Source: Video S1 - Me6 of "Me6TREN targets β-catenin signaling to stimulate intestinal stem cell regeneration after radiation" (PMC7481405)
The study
The authors test whether the small molecule Me6TREN (Me6) affects intestinal stem cells and crypts, using irradiated mice, a rat crypt epithelial cell line (IEC-6) and cultured mouse small intestinal organoids.

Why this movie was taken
It is the Me6-treated half of a pair; a separate file shows the control without Me6. Crypts freshly isolated from the small intestine of normal mice were embedded in Matrigel and grown in standard organoid medium, here with Me6 added. The Me6 concentration for this movie is not stated (1-100 µM was used in related experiments). No irradiation is mentioned for this movie. Single panel, greyscale transmitted-light time-lapse with no fluorescent marker described. Filmed from day 4 to day 7 of culture, about 130 frames. A red clock at top right starts at zero; its last value is hard to read, and the frame interval is not stated. No scale bar is visible.

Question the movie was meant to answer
How do the size and budding of intestinal organoids change over these days in medium containing Me6, for comparison with the control movie?

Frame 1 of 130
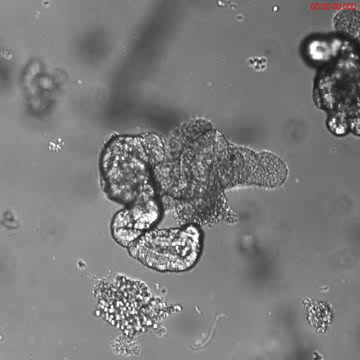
Each isolated crypt has regrown into a mini-gut: a single-layered epithelium closed around a lumen, its apical face turned inward and its basal face against Matrigel. In mouse intestinal organoids generally, Lgr5+ stem cells sit between Paneth cells at bud tips, where Paneth-derived Wnt3, Notch ligands and EGF, with R-spondin and noggin from the medium, sustain division. Daughters move toward the central body, differentiate into absorptive and secretory cells, and are eventually shed into the lumen. New buds arise where Paneth cells form and the epithelium bends outward, so budding and growth report stem-cell output. The experiment asks how these proceed with Me6; only the control can show what Me6 itself contributes.

At day 4 the central organoid is already past the simple cyst stage. It carries several blunt, crypt-like lobes, and one curved lobe shows a thick, radially striped wall of columnar cells around a narrow lumen. Bright grains near its tip may be Paneth granules or luminal material; no marker distinguishes them. The flatter, finely granular half probably lies at another depth or has spread along a surface. A second budded organoid has a dark core, consistent with shed cells in its lumen, while loose clusters of rounded cells nearby are probably crypt fragments that failed to establish.

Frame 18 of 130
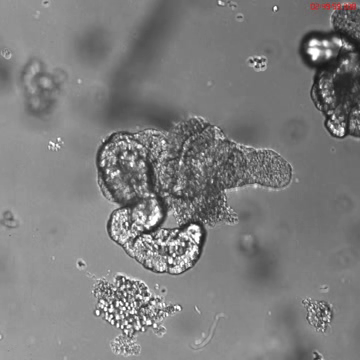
Over about 2 h 50 min on the clock, the central organoid's epithelium reshapes while its outline enlarges by only about 5%. Its finger-like lobe pushes a little farther into the Matrigel while the constriction along its side smooths out. Behind the outer margin of the large lobe, a pale, finely textured lobe that was only a sliver at the start comes into view; it may be growing outward or sliding out from beneath. The curved lobe bends more and its basal outline becomes scalloped with a shallow notch. Its striped wall and narrow lumen blur midway, but by the end a darker space with bright grains is reappearing inside it.

This is short compared with the roughly half-day to one-day cycles known for crypt progenitors and stem cells, so division probably contributes only part of the change. Rearrangement can be faster: in living mouse crypts after ablation of a few cells, stem and Paneth cells re-sorted within about two hours without any division, and blocking ROCK slowed them (PMC6054609). Actomyosin tension and luminal fluid pressure could act here too. The notch could precede crypt splitting, but may be only a transient fold.

The neighbouring organoid also remodels, its thick wall now clearer around the dark core. The loose cell clusters barely change, so growth is confined to organised epithelium.

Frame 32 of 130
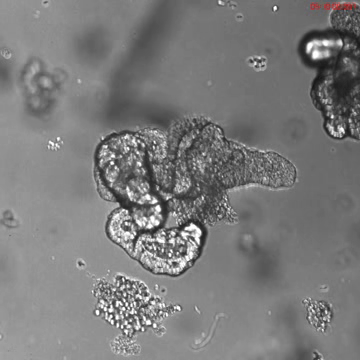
The curved lobe now looks like a crypt with a better-opened lumen: a thick columnar wall surrounds a broader, grain-filled cavity. Its basal notch has become shallower over this roughly 2 h 20 min but a slight dent remains. It has not deepened toward the lumen as crypt splitting would require, so a fold that is relaxing is the likelier reading. Fluid secretion, shed cells or released granules could fill the cavity, although tilting of the lobe would also expose more of it. The small lobe beside it now shows a ring of cells around a tiny lumen, probably an existing tube seen in cross-section rather than a new crypt.

The finger-like lobe advances only slightly. The central wall folds more sharply, mostly late in the interval, while a rounded, grainy mass appears at the neck of the large lobe; this could be infolded epithelium or moving luminal contents. Remodelling therefore still outpaces net growth, and the loose clusters remain inert. The neighbouring organoid's wall is less distinct from its dark core.

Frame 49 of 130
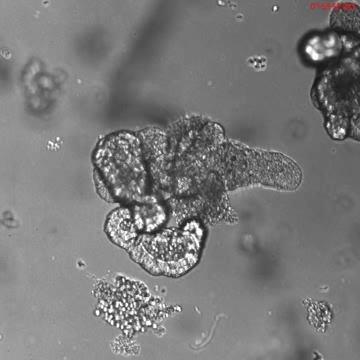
The organoid keeps extending its existing crypt-like lobes without adding a clear new bud over about 2 h 50 min. The finger-like lobe advances slowly and steadily into the Matrigel, its tip staying smooth and rounded, and the large lobe on the opposite side bulges slightly outward. Crypt progenitor division probably feeds this elongation, but luminal pressure and cell rearrangement could contribute, and no individual division can be resolved.

The curved lobe keeps its open, grain-filled lumen, now bounded by a crisper apical edge inside a thick columnar wall. Its persistence favours a real cavity over a brief tilt, although focus may sharpen the edge. The neighbouring small lobe retains its ring of cells around a tiny lumen, supporting the tube interpretation.

The rounded mass at the large lobe's neck loses its outline and the sharp central folds soften, so that mass was more likely shifting luminal contents or a temporary fold than stable infolding. The loose clusters remain inert.

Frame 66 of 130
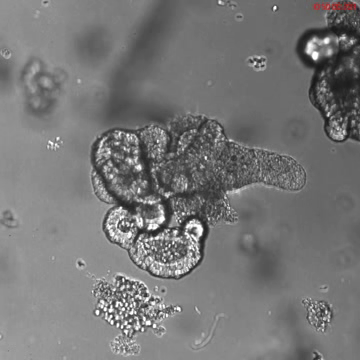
The curved lobe is partitioning into more distinct domains. Over about 2 h 50 min, its bright, upturned end gradually rounds into a small knob set off by a crease, and a slit inside it opens into a small dark hollow that faces the crease, probably the start of its own lumen. The lobe's junction with the ring-shaped lobe also sharpens into a cleft, mainly late, and its residual basal dent disappears. The main cavity becomes more oval and stays packed with grains inside its columnar wall. The knob may be an early secondary bud, but it came from an end already present, so tilting or rounding of that end is also possible. In intestinal organoids, apical actomyosin constriction in the crypt, forces from the villus-like region and osmotic changes in the lumen together shape a bud (PMC11999871); similar forces are plausible here, though no marker shows them.

Across the organoid, a fold beside the upper lobes resolves into a clearer oval lobe, and the upper lobes protrude slightly. The finger-like lobe still lengthens only modestly. The loose clusters remain inert.

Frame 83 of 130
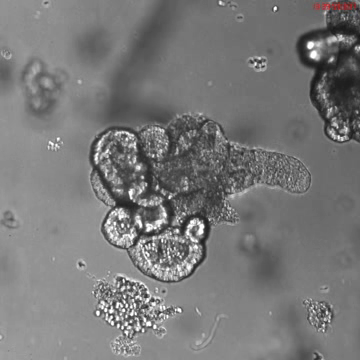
The curved lobe's knob now behaves more like a true secondary bud. Over about 2 h 50 min it rounds while its dark hollow steadily widens, by roughly half or more in area, and late in the interval epithelium closes around it as a ring. Progressive opening behind a stable crease suggests a small lumen and weakens the tilting explanation, though a tube turning end-on could still look similar.

The parent lobe widens and deepens modestly while keeping a thick columnar wall and a grain-filled lumen, so its epithelium is probably adding cells or stretching under luminal pressure without thinning noticeably. The adjacent ring-shaped lobe also rounds and swells slightly, but its tiny lumen becomes harder to distinguish, perhaps as contents or focus shift.

Beside the large lobe, a small upper lobe rounds up behind deeper clefts. The oval lobe next to it remains in place but its edge softens, probably because part of it lies at another depth. The central body starts to darken, as would happen if shed cells collect in its lumen or the tissue thickens. The finger-like lobe continues its slow advance, and the loose clusters stay inert.

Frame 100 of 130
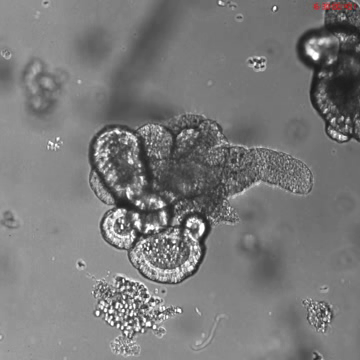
The upper side of the organoid is subdividing into clearer crypt-like lobes. Over about 2 h 50 min the small lobe beside the large one broadens and lengthens, and from midway a deepening cleft separates it from the oval lobe, which regains a bounded edge. Local division with contraction at the clefts could produce this, though some tissue may simply be rotating into view.

The central body darkens clearly, and the neighbouring organoid's core does so over the same hours while the thin finger-like lobe keeps its brightness, so illumination is not the cause. Shed cells accumulating in both lumens, or thickening tissue, would fit.

The curved lobe becomes rounder, its lumen fuller and more evenly packed with grains behind a smooth apical border. Its wall stays thick and columnar, so luminal filling probably drives this rounding while added or rearranged cells preserve wall thickness. The ring-shaped lobe's lumen reappears with bright grains, so it had been obscured rather than closed. The secondary bud persists, with its ring and dark hollow, but barely enlarges.

The finger-like lobe advances only slightly and bends more at its base; the loose clusters stay inert.

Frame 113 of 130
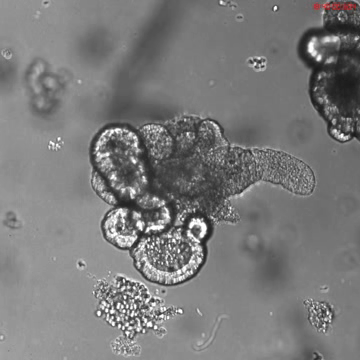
The organoid is refining lobes it already has while overall growth nearly stops, its outline gaining under 1% in about 2 h 10 min. The secondary bud on the curved lobe keeps a hollow of almost constant size, but the hollow becomes more uniformly dark as a bright spot inside it moves to the edge and fades, so its epithelial ring stands out more clearly, mostly late. Loose material leaving the middle of a real lumen would explain this, although the bud could still be a tube seen end-on. The parent lobe keeps its packed lumen and thick columnar wall.

The short segment beside the ring-shaped lobe swells and rounds into its own domain, so luminal filling or local cell addition may be bulging this connecting epithelium outward. Along the upper side, one lobe becomes rounder and a neighbour near the finger-like lobe gains a crisp, domed edge, while the oval lobe between them fades, probably into another depth. The central body stays dark without darkening much further. The finger-like lobe scarcely lengthens beyond the slight drift of the whole organoid, and the loose clusters remain inert.

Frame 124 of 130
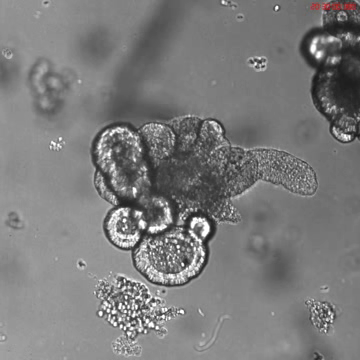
The organoid is rearranging its epithelium around existing lumens, with almost no outward growth in about 1 h 50 min. The ring-shaped lobe organises most clearly: its wall becomes an even, radially striped ring around a compact, grain-filled lumen, as expected of columnar cells aligning their apical faces, although a slight turn toward end-on would look similar. The connecting segment next to it keeps rounding, and the separate band along its upper edge fades late, leaving one curved wall.

The curved lobe's cavity looks broader and its grains more spread out, so fluid may be accumulating among the shed material. Its secondary bud persists, with its hollow only slightly smaller and paler; contents, a small contraction or focus could explain so minor a change.

At the finger-like lobe's base, folds sharpen and outline a small rounded domain, possibly an early bulge. The finger's tip moves only with the organoid's drift, and the loose clusters stay inert.

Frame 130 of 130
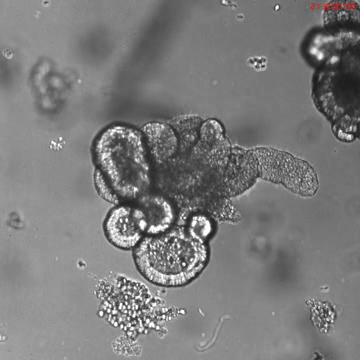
The organoid ends the movie sharpening the lumens of lobes it already has, without visible net growth in this last hour. The large lobe's cavity gradually becomes a more continuous dark oval inside a bright wall, and the connecting segment shows a clearer C-shaped epithelium around a dark centre. Fluid secretion and shifting contents could open these spaces, though a slight tilt or focus change could contribute. The curved lobe's grains rearrange within a stable columnar wall, as expected of loose luminal material. Its secondary bud keeps its hollow. At the finger-like lobe's base the possible bulge does not grow, but a crease across the neck sharpens, marking the lobe off from the body more clearly, as a crypt neck would.

Over about 21.5 h on the clock, less than the stated day 4–7 span, the Me6-treated organoid mainly enlarged and elaborated existing crypt-like lobes and formed one probable secondary bud. The loose clusters never organised. Without the control, none of this can be credited to Me6.

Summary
Intestinal organoids are closed epithelial sheets. In general, stem and Paneth cells at crypt tips supply new cells, while apical constriction, villus-region forces and luminal fluid shape the wall (PMC11999871). No marker here identifies these cells or forces. The central organoid began with several lobes already formed. By about 5 h its curved lobe had opened from a narrow-lumened tube into a grain-filled cavity with a thick columnar wall. From about 8 to 14 h the end of this lobe rounded into a small knob whose hollow, probably a lumen, opened from about 10 h, and the adjoining tube resolved into separate rounded domains. A pale lobe emerged behind the large lobe from the first hours, and upper lobes became better separated between about 14 and 21.5 h. The finger-like lobe lengthened by roughly half overall, about three-quarters of it before 14 h. The central body darkened mainly between about 11 and 16.5 h, consistent with shed cells or thicker tissue. Growth nearly stopped after about 16.5 h. Loose cell clusters never organised.

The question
This movie answers the question partly. In Me6 medium the organoid's outline enlarged by roughly a quarter: the finger-like lobe extended and the curved lobe deepened (frames 1, 32, 83, 130). Budding was mainly elaboration of existing lobes, plus one probable secondary bud (frames 60–130) and better-defined upper lobes (frames 83–130), some of which may have turned into view. The organoid kept its thick epithelium and did not collapse. In the control movie, over the same 21.5 h, a smaller organoid with fewer lobes also enlarged, by roughly a fifth; one lobe lengthened into a finger and another swelled around a packed lumen, but no clear new bud formed. Elongation, luminal filling and late slowing are therefore not specific to Me6. The Me6 organoid ended larger and more lobed, but it also started that way. The clock covers less than the full day 4–7 span, one focal plane cannot measure volume, and one organoid fully in view per movie cannot show that Me6 increased growth or budding; replicates matched for starting size are needed.

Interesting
1. The connected tube becomes a chain of rounded, lumen-containing domains (frames 1, 32, 83, 130). In intestinal organoids early lumen inflation impairs budding, whereas crypts already budded keep their shape (PMC11999871), so contraction at the necks probably has to accompany filling. Rounding is clear; the mechanism is uncertain, and rotation could contribute. Three-dimensional imaging of labelled myosin and membranes, with myosin inhibition or luminal puncture, would test this.

2. Lobes of one organoid differ: the finger-like lobe elongates while the curved lobe rounds around a filling lumen. The control organoid shows the same two behaviours side by side, so the split is probably part of normal organoid growth. Lobes may differ in proliferation, cell composition or pressure. I am fairly sure of the difference, less of its cause. EdU labelling, Lgr5 and lysozyme staining, and swelling assays could separate these.

3. The neighbouring organoid's core and the central body darken over largely the same hours, while the thin finger-like lobe does not. Shed dead cells may be accumulating, implying turnover alongside growth. The control organoid's core also darkens somewhat, mostly earlier. Confidence is low to moderate, since thickness and focus also darken tissue. Live caspase-3/7 and membrane dyes, compared with and without Me6, would distinguish death from thickening.

